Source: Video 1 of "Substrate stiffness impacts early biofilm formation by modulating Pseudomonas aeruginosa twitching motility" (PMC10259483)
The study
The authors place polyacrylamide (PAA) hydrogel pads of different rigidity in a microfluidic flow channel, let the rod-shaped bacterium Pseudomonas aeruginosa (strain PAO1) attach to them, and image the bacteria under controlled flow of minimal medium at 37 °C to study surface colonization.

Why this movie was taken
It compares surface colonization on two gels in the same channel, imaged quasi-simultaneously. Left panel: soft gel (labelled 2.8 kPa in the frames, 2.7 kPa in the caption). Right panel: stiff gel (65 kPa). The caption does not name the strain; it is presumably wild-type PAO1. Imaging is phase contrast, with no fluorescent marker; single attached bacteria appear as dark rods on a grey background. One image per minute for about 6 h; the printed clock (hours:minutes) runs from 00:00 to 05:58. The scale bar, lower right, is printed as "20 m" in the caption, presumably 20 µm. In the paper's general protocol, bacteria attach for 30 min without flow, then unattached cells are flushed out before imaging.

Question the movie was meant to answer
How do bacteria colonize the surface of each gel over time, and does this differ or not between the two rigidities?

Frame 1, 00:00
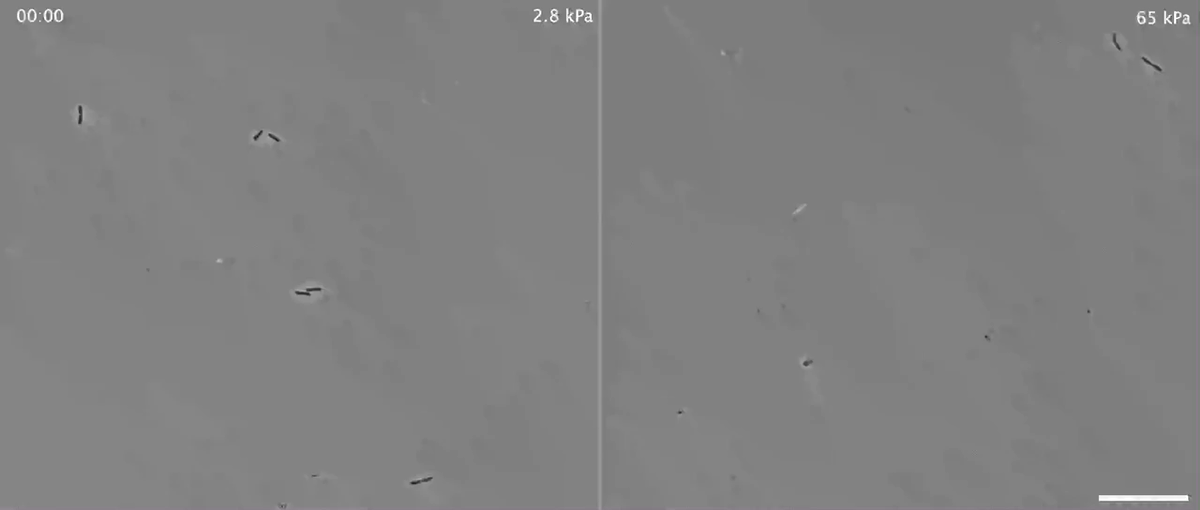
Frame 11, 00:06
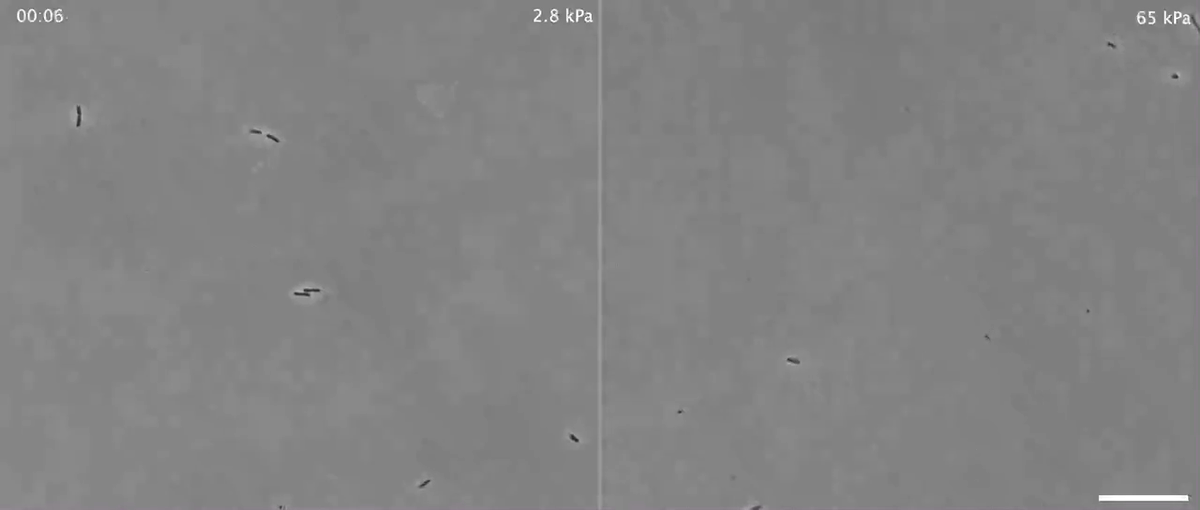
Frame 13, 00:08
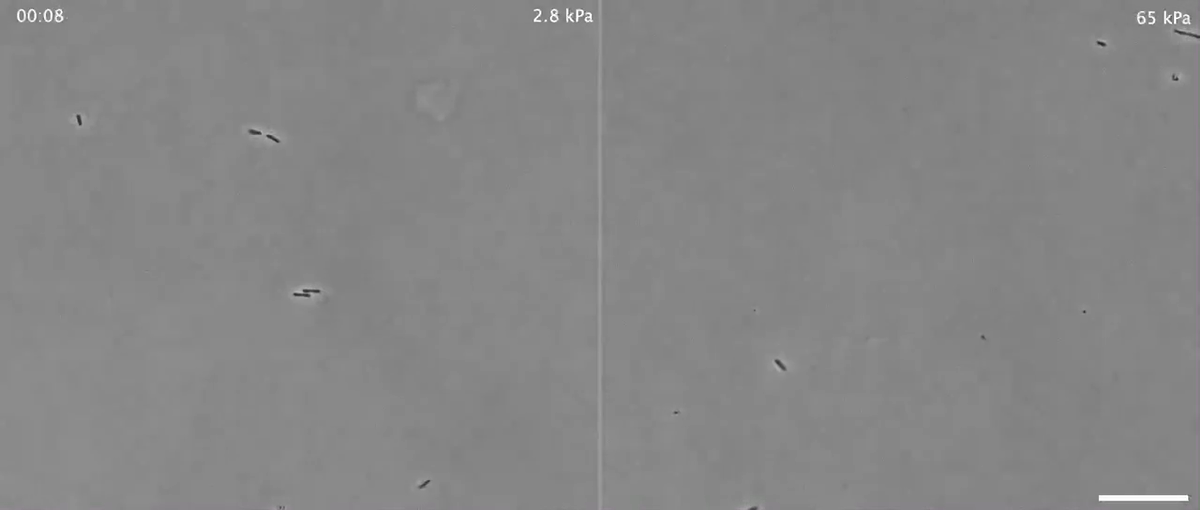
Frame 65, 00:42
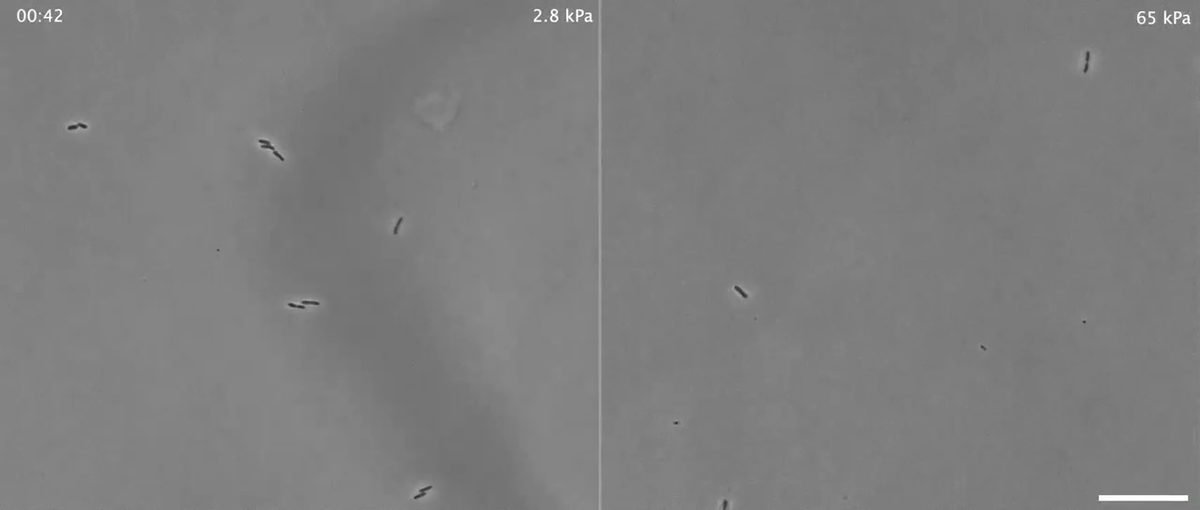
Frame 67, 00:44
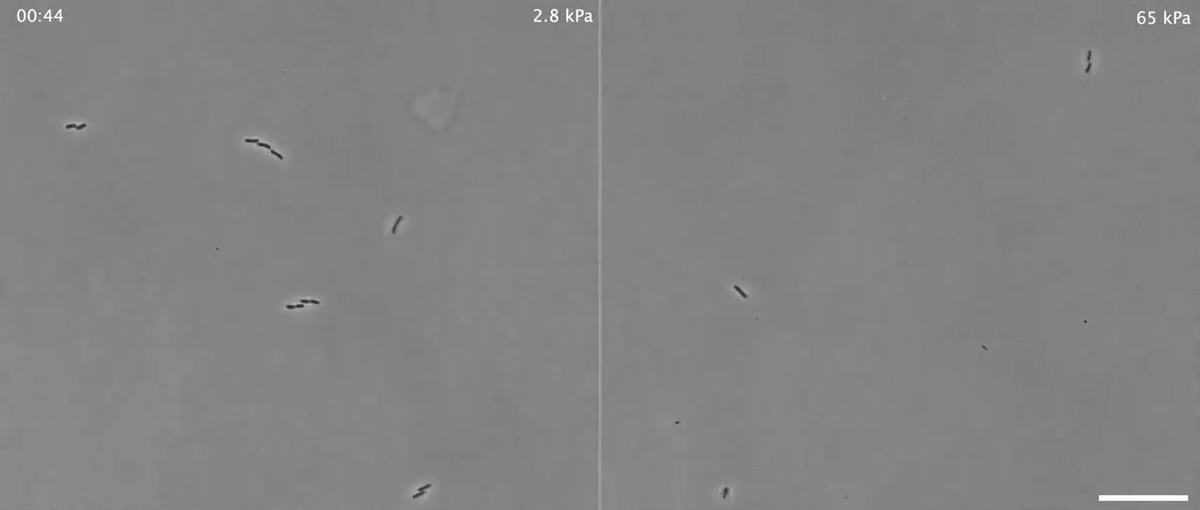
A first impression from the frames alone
Early soft-gel lineages repeatedly lose newborns at division, then later keep most of them. Seen: the overlapping pair stands at two cells at the start, at 00:27 and again at 00:49, although it divided to about four in between. The solitary rod is about half as long by 00:55. The leftmost and lowest families lose cells between 01:40 and 01:49. After about two hours the same families roughly double each generation with few visible losses. Known: asymmetric surface programmes in P. aeruginosa (one daughter stays, one leaves) and multigenerational surface memory have been described. Inference: these lineages may shed about one daughter per division for two or three generations and then switch to retention on the same gel. The switch may set the delay before colony growth and is not a rigidity difference alone. Small numbers, passive loss of weakly attached newborns, and easier trapping of cells in larger groups could also explain it.

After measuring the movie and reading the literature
Early newborn bacteria leave both soft and stiff gels
In the first 66 minutes of one movie, 14 of 20 scored divisions of these surface bacteria lost at least one newborn, on the stiff gel as well as the soft one, and later most scored divisions keep both, though two soft-gel families went on losing cells until 1:48.

The cause of what follows is untested: the movie has no reporter or mutant, and there is no second wild-type gel movie.

Bacteria newly settled on a gel divide but hardly multiply, because newborns leave. The overlapping pair falls back to two cells at 0:28 and again at 0:49. The solitary lander halves at 0:53. The leftmost and lowest families lose cells from 0:08 and 0:02 until 1:48 and 1:46. A fifth family loses one at 0:54 but keeps others from 0:21. Up to 1:06, 9 of 15 soft-gel divisions lost at least one newborn. Survivors regrow from newborn length, so these are departures and not focus loss. After two hours the families visibly increase, though soft-gel area growth does not speed up, probably because cells stack.

The loss is not peculiar to soft gel. On the stiff gel 5 of 5 scored divisions up to 1:06 lost a newborn and 0 of 6 did from 1:14 to 2:00; that population then doubles every 31-32 min. This supports the reader's doubt that rigidity alone matters. Counting generations since landing is not sufficient: three early landers lost a daughter at their first division, while 5 of 6 late soft-gel landers kept both. Nor is family size: among cells alone when dividing, 8 of 10 lost a daughter early and 1 of 11 later (p 0.002; soft alone p 0.22). The time cut was chosen after looking, one reader scored, and relatives were pooled.

Several results weigh against a clean switch. Of 13 clearly timed soft-gel divisions between 1:08 and 2:00, 5 still lost a cell, all in two families. Two founders kept both daughters early, at 0:30 and 0:43. One late lander lost a daughter at 4:02. Glass Video 2 grows in an uneven way and its daughters were not scored. Late landers may descend from surface-grown kin, so inherited memory stays as likely as a change in the channel.

The source already reports that 35% of bacteria detach, independent of rigidity, one daughter leaving after about 70% of divisions, and says this might change later; its soft-gel coverage starts flat. The nearest paper opened describes families that shed or keep progeny and a lag before growth in PAO1 and PA14. What remains new is small: the fall in loss seen within one movie on two rigidities, and the late landers.

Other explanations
1. Shared change in the channel (surface conditioning, or recovery after transfer from LB to TB:PBS and the flush). For: both gels, late landers retained 5 of 6. Against: soft families differ by an hour and one late loss. About 35% as main driver; untested.
2. Inherited surface memory. For: published for P. aeruginosa; fits family differences; ancestry of landers unknown. Against: nothing decisive. About 35%; untested.
3. Trapping by neighbours. For: soft losses come from groups of one to four cells. Against: 10 of 11 late lone-cell divisions keep both. About 20%, as a contributor.
4. Passive shear removal alone. Against: stated constant flow of 2.5 mPa while loss falls. About 5%; actual flow was not measured.
5. Artefact. Repeated frames were removed, survivors regrow from newborn length, and upright cells that return were not counted as lost. About 5% for the early losses.

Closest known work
Nearest opened: PMC7042694 (Lee et al. 2020, passages): PAO1 and PA14 family trees with one-legged and two-legged divisions, time-dependent detachment, population lag then exponential rise, PAO1 committing quickly. Differs: lag 10-20 h, division 1.4-1.9 h, no soft gels in the passages read, and lineage time rather than experiment time is held to be the useful clock, which speaks against a shared clock.
PMC10259483 (source, opened): same early loss at the same rate, rigidity-independent; late change only suggested.
PMC10564899 (passages): lag phase on hydrogels as replication offset by detachment; c-di-GMP and PilY1; population level in the passages read.
PMC9075953 (passages): unequal c-di-GMP in daughters.
PMC6615863, PMC5856753: abstracts only.
Lee et al. 2018 was not in the collection; Laventie et al. 2019 was not found.
Left as new: only the fall in newborn loss within one movie on two gel rigidities, and retention by 5 of 6 late landers.

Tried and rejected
Automatic loss detection from family area missed many losses visible by eye (drops under its 60-pixel threshold, stacking, upright cells) and was not used. Soft area growth after 2 h shows no acceleration and was rejected as a loss measure. Not scored: late divisions in crowded families, the stiff division at about 0:03, a possible loss at 2:33. Rejected as sufficient alone: soft gel only, generation only, family size only. A sharp common switch is also not supported on soft gel.

